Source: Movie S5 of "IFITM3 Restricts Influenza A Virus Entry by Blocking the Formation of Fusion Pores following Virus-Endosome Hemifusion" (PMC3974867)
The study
The authors follow single fluorescent virus particles in live cells, with or without over-expressed IFITM3, to find which step of virus-endosome fusion this protein affects.

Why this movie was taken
It is an example from a control cell without added IFITM3 (MDCK; the matching figure says empty-vector MDCK). The particle is an HIV-based pseudovirus carrying influenza WSN HA and NA. Green is YFP-Vpr, a marker of the viral core used as the tracking reference; red is mCherry from Gag-iCherry, a viral content marker free to leave through a fusion pore. A particle with both looks yellow. Virus was bound in the cold, then the cell was warmed to 37°C. Single panel; the figure images are projections of 3 confocal planes about 2 µm apart. Methods give 7–8 s per time point. The printed clock runs from 0 to about 11 min 53 s after warming. The scale bar label appears to read 5.10 µm. The white arrowhead is not explained in the caption.

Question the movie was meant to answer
Do the red and green signals of a single particle change over time in this cell, and if so, how and when?

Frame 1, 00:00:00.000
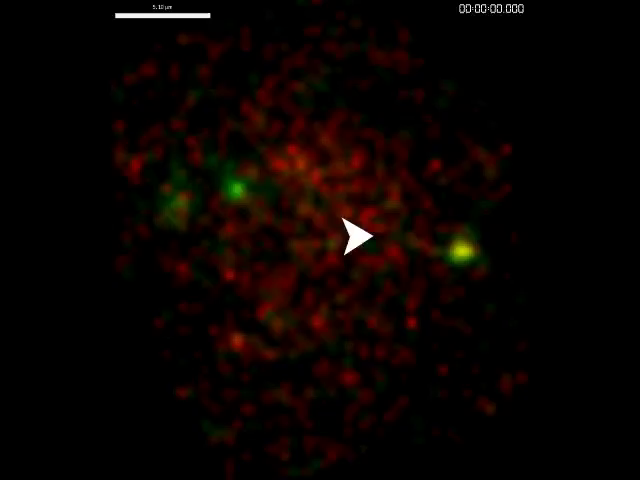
At the start of warming, a particle near the cell edge still holds both its core and its contents: YFP-Vpr and mCherry coincide in one compact spot, the one the arrowhead seems to point toward. The particle is an HIV core wrapped in an envelope carrying influenza HA and NA. HA binds sialic acid on the MDCK cell, and cold binding holds virus at the surface because endocytosis is blocked. From other work, warming lets the cell internalise such particles and carry them into acidifying endosomes, where low pH refolds HA so that viral and endosomal membranes merge. If a pore opens and widens enough, free mCherry should escape and dilute into the cytosol, while YFP-Vpr stays with the core and marks its position. Loss of mCherry with YFP-Vpr retained would therefore report content release; this cell, without added IFITM3, sets the baseline.

No release from this particle is evident yet. Its position suggests it is at or just beneath the plasma membrane, but without a membrane or endosome marker that is a guess. Across the cell, two other spots, one brighter than the other, show YFP-Vpr with little mCherry; they may have packaged little or already lost some contents. The many dim mCherry-channel speckles are probably cellular autofluorescence, which limits detection of faint mCherry.

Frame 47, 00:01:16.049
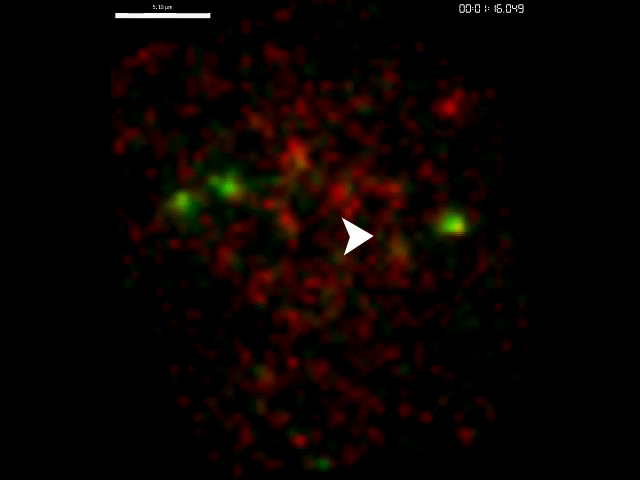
The particle still carries its core and probably most of its contents as it begins to move inward. It stays almost in place for the first 20 s or so and shifts less than 1 µm along the cell periphery in the next 50 s; about half of its net 1.5 µm then comes in the last 6 s, a step of roughly 0.8 µm inward (about 0.14 µm/s). The YFP-Vpr spots across the cell shift much less overall, so this is not simply the whole cell moving. In other work, microtubule motors move virus-carrying endosomes at around 1 µm/s; the slow early creep fits confined or actin-linked movement at or just under the plasma membrane, and the last step could be the start of transport, though uptake cannot be read from these markers.

The particle's mCherry share now looks lower, but it varied earlier without a lasting drop, and some mCherry still overlaps one side of the core. A release event is therefore not established; a real one should leave mCherry persistently absent. The brighter core across the cell shows weak mCherry that clears the background only in some views, so it may carry a small load. A third mCherry-poor core has become visible at the far end of the cell.

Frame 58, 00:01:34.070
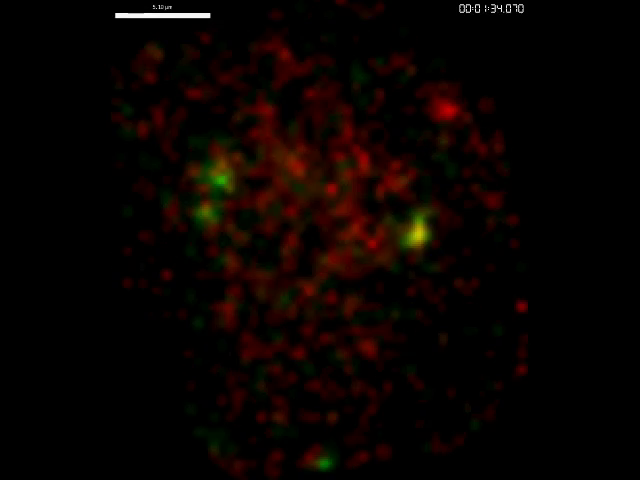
The particle is still intact: mCherry again overlaps its core strongly, so the low mCherry share in the last note was a passing fluctuation, not content release. Escaped mCherry would dilute into the cytosol and could not return. Uneven focus between the two channels, or movement between their exposures, could produce such a dip.

What has changed is transport. The particle moves about 2 µm toward the cell interior in 18 s, in bursts: a short step, a near pause, then roughly 1.5 µm in the last 6 s (about 0.25 µm/s). The bright mCherry-only spot near the same edge barely moves, so the cell is not simply shifting. Inward stop-and-go motion suggests that an endosome now carries the virus, perhaps drawn by dynein along microtubules, but actin-driven motion or movement along the surface remains possible without an endosome marker. Across the cell, one YFP-Vpr core also shifts about 1.4 µm inward, mostly early in the interval.

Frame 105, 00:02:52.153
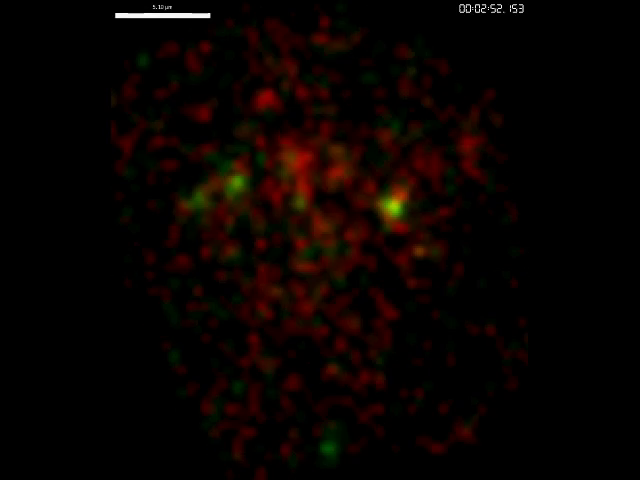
The virus particle makes no net progress for about a minute and then makes another inward run, with its contents apparently still inside. Until about 2:40 it jitters within a zone about 1.7 µm long, including a 1.7 µm hop back between 1:52 and 1:58, and ends almost where it began, its mCherry fluctuating but repeatedly overlapping the YFP-Vpr core. It then moves about 2 µm inward within 12 s, some 1.4 µm of it in the first 6 s (about 0.23 µm/s), while the cores across the cell shift much less. Such pause-and-run motion would fit a virus-carrying endosome that intermittently engages a motor, probably dynein, but these markers cannot prove it.

At the end of the run the core looks poorer in mCherry, with some mCherry beside it. Similar dips have recovered, and movement between exposures could separate the signals, so release is not established.

The mCherry-only spot disappears between 1:52 and 1:58; with no core to follow, departure from focus or detachment is as plausible as dispersal. Across the cell, the two YFP-Vpr cores become indistinguishable around 2:10 but are separate again by 2:16, so they did not lastingly merge.

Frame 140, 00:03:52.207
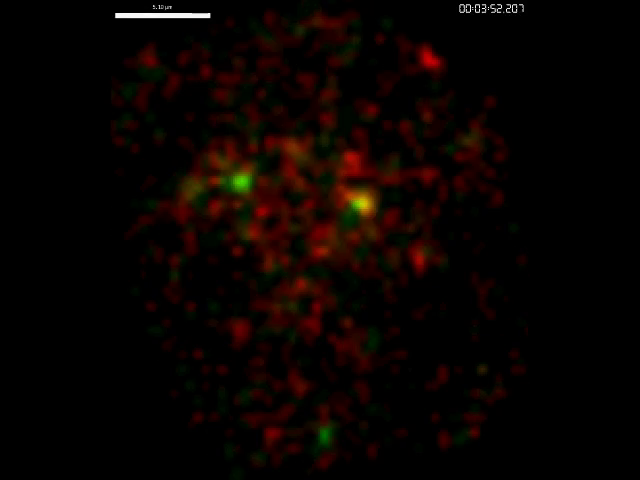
The virus particle still retains its contents as it moves deeper into the cell: mCherry overlaps the YFP-Vpr core strongly at 2:58, 3:10 and 3:22. The mCherry-poor look at the end of the last run was therefore another passing dip. A similar dip at 3:28 recovers by 3:34, and at 3:52 mCherry overlaps most of the core, slightly offset. No pore wide enough to empty the particle has opened; an early fusion step such as hemifusion, or a pore too small to pass mCherry, would be invisible here.

After its last run the particle stays put until about 3:10, then moves roughly 1.5 µm inward, about 1 µm of it in a single 6-s step between 3:28 and 3:34 (around 0.17 µm/s). The brighter core across the cell shifts only about 0.2 µm. This approach probably reflects an endosome moving in short, interrupted steps toward the perinuclear region, where acidic late endosomes gather in other cells; neither compartment nor pH is reported here.

The brighter core across the cell overlaps mCherry clearly at 3:10 and 3:34 and weakly in between, so it may hold a small load of contents.

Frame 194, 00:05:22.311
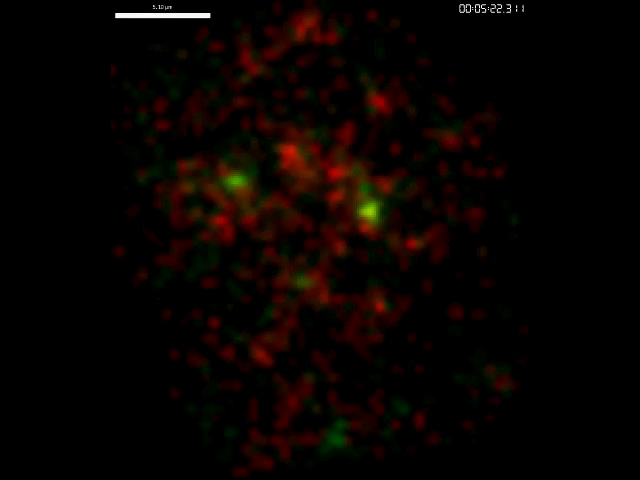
The virus particle has stopped travelling inward and now stays at one site in the cell interior, still holding at least part of its contents. Over 90 s its core wanders within about 1 µm and ends roughly 0.6 µm from where it began, slightly back toward the edge it came from. This would fit an endosome that is tethered or has let go of its motor, probably while it matures and acidifies, though neither is reported here.

mCherry overlaps the YFP-Vpr core strongly from 4:04 to 4:34 and clearly at 4:52, 5:04 and 5:16, so no full release occurred by then. At 5:22 the mCherry share is lower while YFP-Vpr stays bright. A pore beginning to leak would look like this, but so did earlier dips that recovered; only lasting loss would decide it.

The brighter core across the cell also stays put. Its mCherry is hard to judge in single views, but it recurs and on average stands above the surrounding speckle, at roughly a third of the tracked particle's level, so this core probably carries a small load or sits with something that shines in that channel.

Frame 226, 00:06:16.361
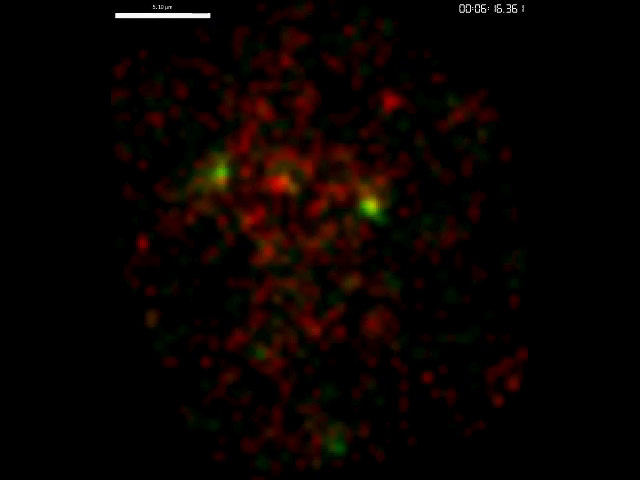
The virus particle remains parked at its site in the cell interior with its contents still inside: mCherry overlaps the YFP-Vpr core in every view from 5:28 to 6:04, strongly at 5:28, 5:46 and 6:04 and only partly at 5:34, so the lower share at 5:22 was another passing dip and not the start of a leak. At 6:16 part of the core again looks poor in mCherry, but only lasting loss would report release.

The core wanders within about 0.6 µm and ends about 0.3 µm from where it began, tighter than in the previous interval. This fits an endosome held in place or detached from its motor, perhaps while its lumen acidifies towards the pH that refolds HA; the markers report neither. A pore too small to pass mCherry would also be invisible.

The brighter core across the cell drifts about 0.9 µm outward. Its strong mCherry overlap at 5:58 is mostly gone by 6:04, a brief coincidence or a fluctuation of a weak load; how much content this particle holds stays unclear.

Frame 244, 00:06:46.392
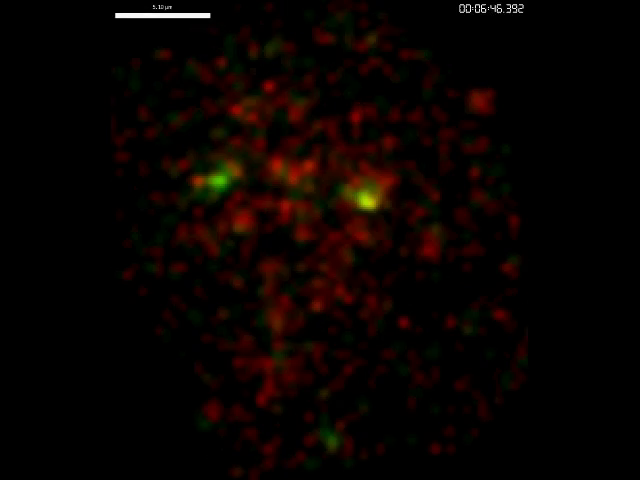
The virus particle is still parked in the cell interior and still unemptied. mCherry covers much of the YFP-Vpr core again at 6:22 and 6:28 and is especially strong at 6:40, so the mCherry-poor patch at 6:16 was another passing dip. A milder one-sided dip at 6:34 recovers within 6 s. Nearly seven minutes after warming, this particle has therefore not opened a lasting pore wide enough to drain mCherry, although hemifusion or a smaller pore would be invisible.

The core creeps about 0.6 µm until 6:40, then slips slightly back, a net shift near 0.4 µm. This confined wandering still fits an endosome that is tethered or only briefly pulled, and HA may be waiting there for sufficiently low pH; neither compartment nor pH is reported.

Across the cell, the brighter core also stays within about 0.7 µm and remains mostly YFP-Vpr, with weak and variable mCherry on it and more beside it. This fits a small load, but cannot tell earlier partial release from contents never packaged.

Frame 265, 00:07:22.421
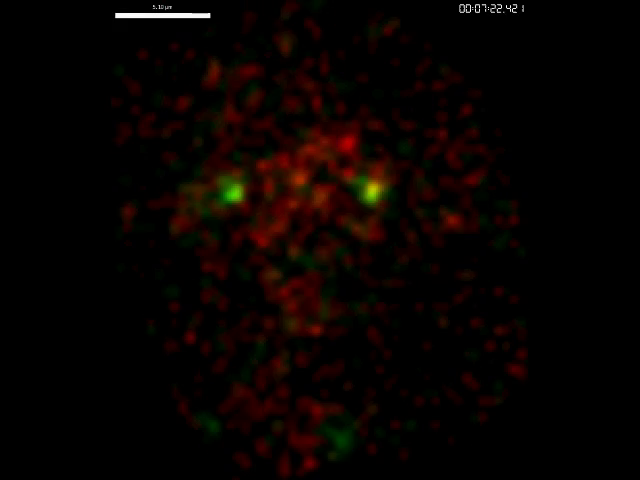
The virus particle is still parked in the cell interior with contents inside: mCherry overlaps the YFP-Vpr core in every view from 6:46 to 7:10, and at 7:22 it still covers much of it, mainly one side. That one-sided look matches earlier dips that recovered, so it does not report release. The core wanders within about 1 µm, fastest between 6:52 and 6:58, and ends about 0.6 µm away, which still fits a tethered endosome. HA may not yet have met a low enough pH, or any pore may be too small to pass mCherry.

Across the cell, the brighter core pauses for about 20 s and then moves roughly 1.1 µm inward in the 6 s before 7:22 (about 0.18 µm/s). The tracked particle hardly moves then, so this is probably its own transport. mCherry overlaps this core strongly in two consecutive views, 7:10 and 7:16, and more weakly at 7:22. A coincidence with background is less likely to last two views, so the core may hold some contents or have met an mCherry-bright compartment; the tracked particle's repeated overlap is still the better evidence.

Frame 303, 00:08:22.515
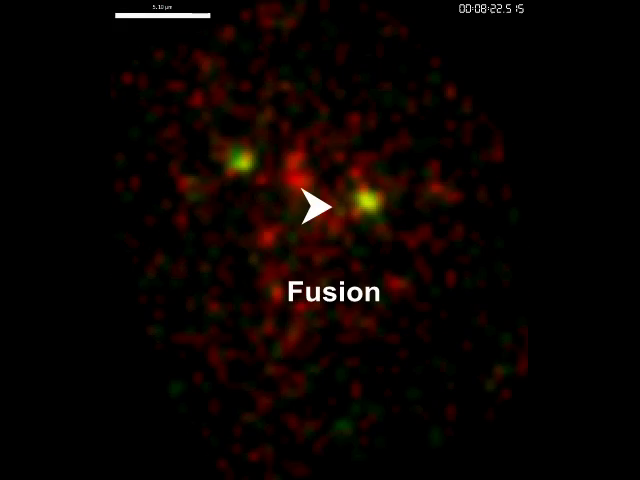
The tracked particle's membrane is probably at or near fusion with the endosome, but its contents have not yet escaped. The authors' "Fusion" label and arrowhead now mark it, yet mCherry still overlaps the YFP-Vpr core strongly at 8:04, 8:16 and 8:22; a dip at 7:40 recovered. The label therefore comes from the authors' whole trace, and this view shows a still intact state or a pore too narrow to pass mCherry. Low pH would be refolding HA about now, though pH is not reported. If release follows, mCherry should vanish from the core and stay gone.

The core jitters until 7:52, slips about 1 µm by 8:04, then wanders, ending about 0.5 µm from its start.

Across the cell, the other core moves roughly 2 µm by 7:40, then partly returns. mCherry now overlaps it in most views, at about twice its average in the first six minutes, while its YFP-Vpr rises much less. A core cannot regain free marker, so it has perhaps joined a second particle or an mCherry-bright compartment; the earlier suggestion that it was empty is weakened.

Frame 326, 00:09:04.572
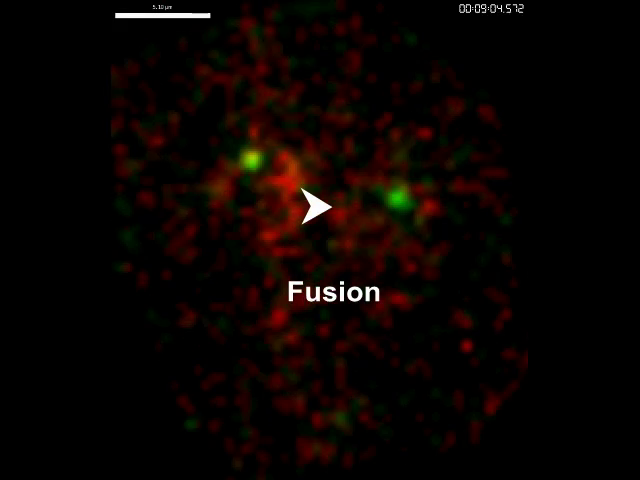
The tracked particle has now very probably fused and released its contents: mCherry leaves while the YFP-Vpr core stays. Both overlap strongly at 8:28 and both dim at 8:34, which was a focus change or a brief movement, because both are back on one compact spot at 8:40. The loss itself is abrupt: by 8:46 about half of the particle's mCherry is gone, and from 8:52 to 9:04 little or none rises above the surroundings, with YFP-Vpr as bright as at 8:40. This is the clearest and most sustained loss so far, and it puts the last intact view at 8:40, about 20 s after the label appeared. In HIV-core particles carrying the same marker pair, mCherry release on lysis also finished within about 5 s [PMC3739801].

The escaped mCherry would dilute into the cytosol too thinly to see. The other core still overlaps mCherry at 9:04, arguing against general bleaching. Acid quenching is also unlikely, since YFP is far more acid-sensitive than mCherry [PMC3739801] and does not dim. Probably low pH has refolded HA and opened a pore wide enough for mCherry, without IFITM3 to hinder it.

The emptied core shifts about 1.6 µm from its 8:22 position, over 1 µm of it between 8:46 and 8:52, so it may still be attached to a moving endosome or be loose in the cytosol.

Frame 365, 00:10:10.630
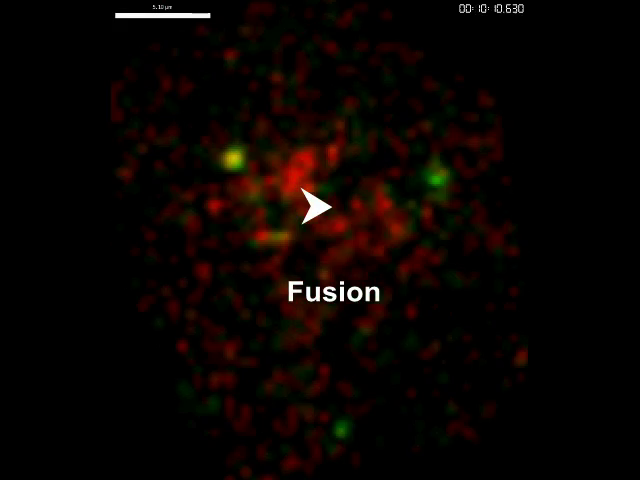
The tracked particle stays emptied, which strengthens the fusion reading. For more than a minute its YFP-Vpr core persists without lasting mCherry: slight overlap at 9:16 and 9:22 is gone by 9:34, and later mCherry lies mostly beside it. No earlier dip lasted this long. The other core keeps mCherry throughout, arguing against bleaching; it has apparently not released its contents, although its mCherry is also higher than in the first minutes, so some of it may come from a neighbour.

The emptied core shifts about 1 µm by 9:16, hovers until 9:46, then jumps about 1.3 µm outward in 6 s (about 0.2 µm/s) and, after a pause, covers roughly another 1.3 µm by 10:10, ending farther from the cell centre. Such directed, stepwise movement suggests it is still attached to an endosome or carried by a motor, though neither is marked. Its dimmer YFP-Vpr at 10:10 could be defocus or early Vpr loss: in related HIV-core pseudoviruses, labelled Vpr leaves the core over several minutes after fusion [PMC4625717].

The mCherry-poor core at the far end of the cell, present since the first minutes, brightens again, probably by returning to focus.

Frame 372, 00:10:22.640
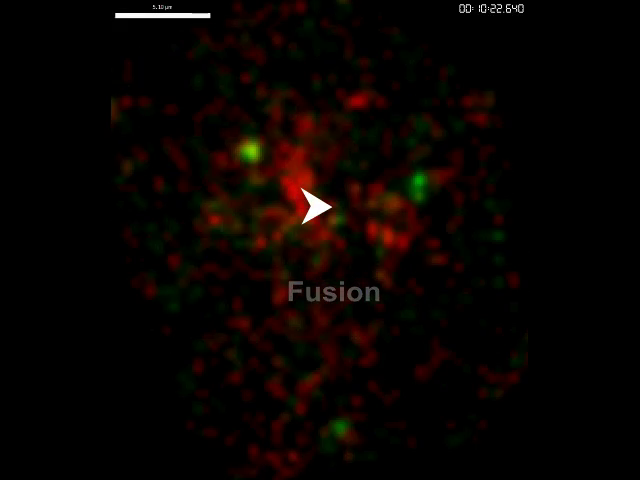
The tracked particle stays emptied, and its core now reverses direction, which points to active transport rather than drift. It edges about 0.7 µm further out by 10:16, then runs roughly 1.6 µm back toward the cell interior in 6 s (about 0.27 µm/s). The other core runs about 1.5 µm inward over the same 6 s from the opposite side, while the core at the far end of the cell hardly shifts, so whole-cell movement cannot explain it. In other cells, endosomes often reverse as opposing motors compete; the emptied core may still ride on one, but no marker shows this.

No mCherry returns to the core, although some lies beside it at 10:22. Its YFP-Vpr stays about 30% dimmer than in the minute before 10:10, while the other core holds its level, so early Vpr loss and defocus both remain possible.

The other core's mCherry lies to one side at 10:16, perhaps because it moves between exposures, and is weaker but still present at 10:22. Only lasting loss would report a second release.

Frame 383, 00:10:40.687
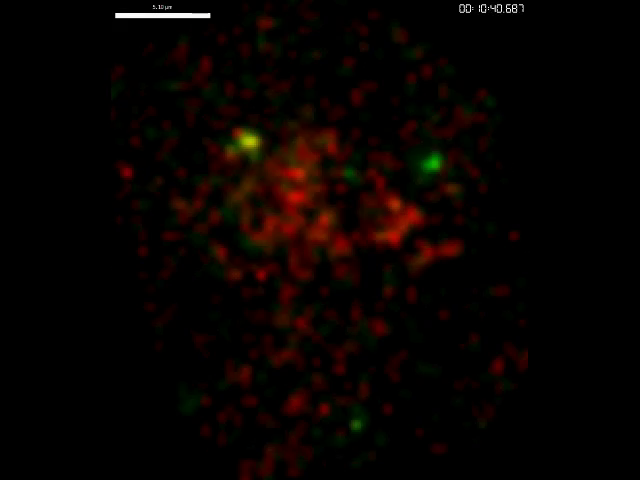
The tracked particle stays emptied, and its core again switches direction. It moves about 1 µm outward or sideways in each of the first two 6-s steps (roughly 0.17 µm/s), then slips back about 0.7 µm by 10:40. The core that still holds its contents barely moves while the tracked core makes these two steps, so this is not the whole cell shifting. The back-and-forth fits cargo pulled alternately by opposing motors, probably still on an endosome, though a freed core carried on the cytoskeleton would look the same.

Its YFP-Vpr returns to its earlier level at 10:28, so the dimness before was largely focus, and then sits about 20% lower at 10:34 and 10:40, with almost no mCherry on it about two minutes after the loss. That persistence supports content release through an enlarged fusion pore; the small decline is too slight to show whether the core is losing Vpr.

The other core, whose mCherry looked weaker at 10:22, shows strong overlap again by 10:40. That decline was a passing dip, so no second release has occurred, and general bleaching remains unlikely.

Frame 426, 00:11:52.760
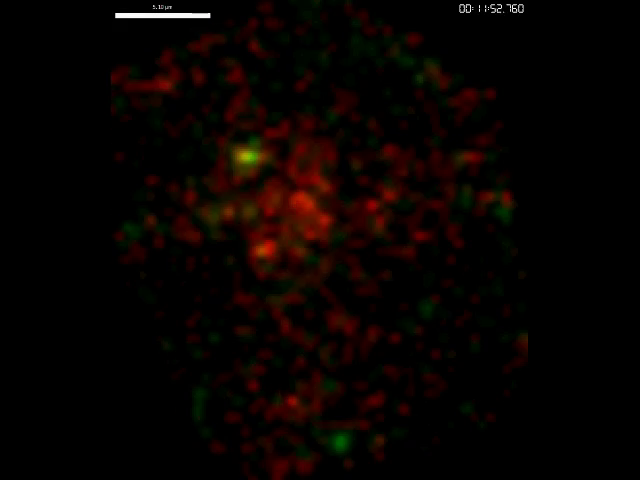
The tracked particle stays emptied as its core travels back toward the cell edge, covering roughly 4 µm by 11:40. It goes stepwise: about 1.4 µm by 11:04, a near pause, then a faster 1.8 µm between 11:16 and 11:28. The core still holding its contents stays within about 0.7 µm, so the cell is not shifting. This fits renewed outward transport, perhaps by kinesin on an endosome, though neither is marked.

mCherry does not return to the core through 11:40, three minutes after its loss, supporting content release through an enlarged fusion pore. Its YFP-Vpr averages about 40% below its level before 10:10 from 10:46 to 11:28, then drops to a faint trace by 11:46, while the other core keeps its YFP-Vpr. In related HIV-core pseudoviruses, labelled Vpr leaves the core within minutes of fusion without bleaching [PMC4625717], so this may be the same shedding; the core leaving the imaged planes as it nears the edge would look similar. At 11:40 YFP-Vpr appears as two spots about 1.2 µm apart, perhaps a fast core caught in different planes, core break-up or a second particle.

The other core's mCherry fluctuates but still overlaps it at 11:52, so in the same cell one particle has released its contents and another apparently has not.

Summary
The HIV core is wrapped in an envelope carrying influenza HA and NA. In other work, HA binds the cell, the particle is endocytosed, and acid refolds HA so that viral and endosomal membranes merge. Free mCherry escapes only if the pore widens enough, while YFP-Vpr marks the core. After warming, the tracked particle crept along the cell edge, then moved inward in bursts between about 1:10 and 3:52, roughly 6 µm net from its start. It then stayed within about 2 µm in the cell interior until 8:40, with mCherry dips that always recovered. Both signals dimmed at 8:34 but were back together at 8:40; mCherry was about half gone at 8:46 and near background from 8:52, while YFP-Vpr kept its level. The contents very probably escaped into the cytosol in those 6–12 s. The emptied core then moved outward, reversed near 10:22, and travelled back toward the edge, its YFP-Vpr weakening until it faded at 11:46–11:52. Uptake, endosome identity and pH were not reported.

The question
Yes: the tracked particle loses mCherry between 8:40 and 8:52 while its YFP-Vpr persists, and mCherry does not return to the core through 11:40. The frames at 0:00, 3:52, 6:46 and 8:40 show the intact particle; 9:04 and 10:10 show the emptied core. The authors' "Fusion" label appears at 8:22, about 20 s before the loss begins. Another core keeps mCherry to 11:52, arguing against bleaching, and acid would dim YFP before mCherry [PMC3739801]. The authors' own A549 example (Movie S4) loses mCherry just as abruptly. The answer is clear for direction, order and timing, but only partial for mechanism. One particle in one control cell cannot show IFITM3's effect, and hemifusion or a small pore would be invisible.

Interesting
1. The emptied core runs outward and reverses after release. It may stay attached to the endosome, or a freed core may engage motors. The motion is fairly certain, the carrier unknown. Label late endosomes (Rab7) and microtubules, and depolymerise microtubules with nocodazole.

2. The emptied core's YFP-Vpr is about 40% weaker by 10:46–11:28, then nearly gone, while the other core keeps its signal. In other pseudoviruses Vpr leaves the core within minutes of fusion [PMC4625717]; departure from focus could add to it. Confidence is moderate in the decline, low in the cause. Image full 3D stacks and look for YFP-Vpr reaching the nucleus.

3. The core across the cell carries weak mCherry, about a third of the tracked particle's, until about 7:00, then about twice as much. It may have met an autofluorescent or mCherry-bearing compartment, or another particle may have joined or replaced it; a core cannot refill. Confidence is moderate in the change, low in the cause. Image faster in 3D, with virus-free cells as a control.

4. The tracked particle stays parked for nearly five minutes before release. This may be time for acidification, or for a small pore to enlarge; a single event makes this a guess. Test with a pH-sensitive envelope label, a hemifusion dye, and bafilomycin added at different times.

